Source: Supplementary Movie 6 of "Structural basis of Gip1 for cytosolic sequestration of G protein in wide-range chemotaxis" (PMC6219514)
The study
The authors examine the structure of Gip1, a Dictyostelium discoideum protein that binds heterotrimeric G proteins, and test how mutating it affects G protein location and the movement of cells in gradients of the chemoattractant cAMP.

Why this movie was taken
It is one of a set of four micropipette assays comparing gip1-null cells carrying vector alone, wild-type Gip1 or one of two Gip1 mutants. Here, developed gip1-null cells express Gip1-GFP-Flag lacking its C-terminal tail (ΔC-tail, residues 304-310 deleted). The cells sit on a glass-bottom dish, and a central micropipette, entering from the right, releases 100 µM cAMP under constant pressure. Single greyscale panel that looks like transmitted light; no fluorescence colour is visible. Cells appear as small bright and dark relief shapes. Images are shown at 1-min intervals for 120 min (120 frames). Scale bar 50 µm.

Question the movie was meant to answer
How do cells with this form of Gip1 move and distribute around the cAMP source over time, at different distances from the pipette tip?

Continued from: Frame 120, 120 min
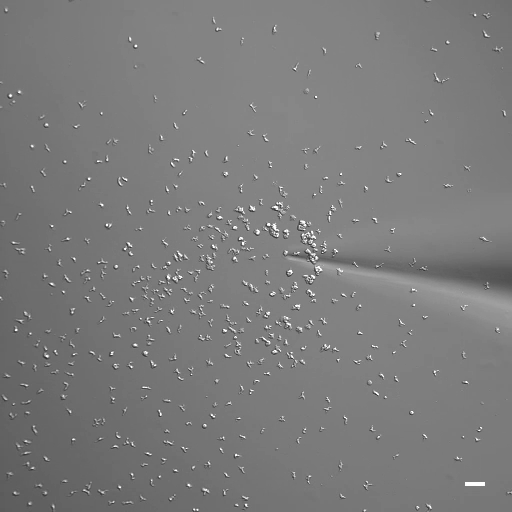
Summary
Developed Dictyostelium cells sense cAMP through cAR1 and a heterotrimeric G protein, which biases actin assembly toward the source. Gip1 keeps a cytosolic G protein reserve that is redistributed along steep gradients (PMC8369479); these cells have only the tail-less form. At 0 min they were scattered and largely unpolarised, and until about 13 min they protruded without a shared heading. Weak inward bias appeared by 18-26 min, then spread among distant cells (29-34 min), the responders crawling at roughly 5-10 µm per minute. By 49-63 min they had moved well inward, but leaders lost direction about 100 µm from the tip, and by 71 min arrivals had built an incomplete arc. From 73 to 79 min the whole field paused; the outer cells then resumed, while those within about 100 µm rounded up and stayed so to about 94 min. By 120 min the population formed a broad, loose aggregate, with clumps flanking the shaft and one cell at the opening. Probably, front-rear signalling weakens as cAMP rises.

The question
The movie answers it for this form of Gip1. ΔC-tail cells clearly redistribute toward the source from several hundred micrometres away (26-120 min), and they approach more slowly the nearer they are: averaged over 26-71 min, about 3 µm per minute at 300-550 µm, 1 at 100-150 µm and none within 100 µm. Most arrivals stop about 70-140 µm out. A cell that reached the opening at about 98 min crawled past it and away, so this is poor steering, not immobility. The failure is not absolute, since the sparse zone ahead of the tip partly fills by 120 min.

The companion movies support a role for the tail. Wild-type Gip1 cells steer well at 100-200 µm and cluster around the opening by 120 min, whereas vector cells form a ring there. At the end, about 14% of wild-type cells lie within 150 µm, against 10% here, 7% for vector and 5% for D208A. All four populations start slowly, so the early delay is not caused by losing the tail. These are single movies with different cell densities and pipette placements, and local cAMP is unmeasured.

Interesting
1. The stalling zone shrinks with time, and the area ahead of the tip, nearly empty at 86 min, partly fills by 120. Cells may adapt slowly, degrade cAMP with secreted phosphodiesterase, or face declining outflow. The filling is clear; its cause is not. Imaging a tracer dye in the pipette, and using phosphodiesterase-resistant Sp-cAMPS, would separate these.

2. Cells at all distances slow and lose direction together at about 73-79 min, just after inner cells advance, and inner cells round up as the outer ones restart. The pause is clear and absent from the companion movies. A brief interruption of outflow followed by its return could explain all three steps; a relayed cAMP pulse is less likely, because cells up to about 550 µm away slow within about a minute of each other. My confidence in the cause is low. Tracer dye in the pipette with a cAMP FRET sensor, or caffeine to block relay, would test it.

3. Cells differ in responsiveness: those beside the outer shaft steer early, the lower-left ones late, and some round cells never move. Uneven gradients, uneven development or different Gip1 levels could explain this. The difference is fairly certain, its origin a guess. Tracking each cell alongside its Gip1-GFP and a cAR1 reporter, with dye in the pipette, would help.

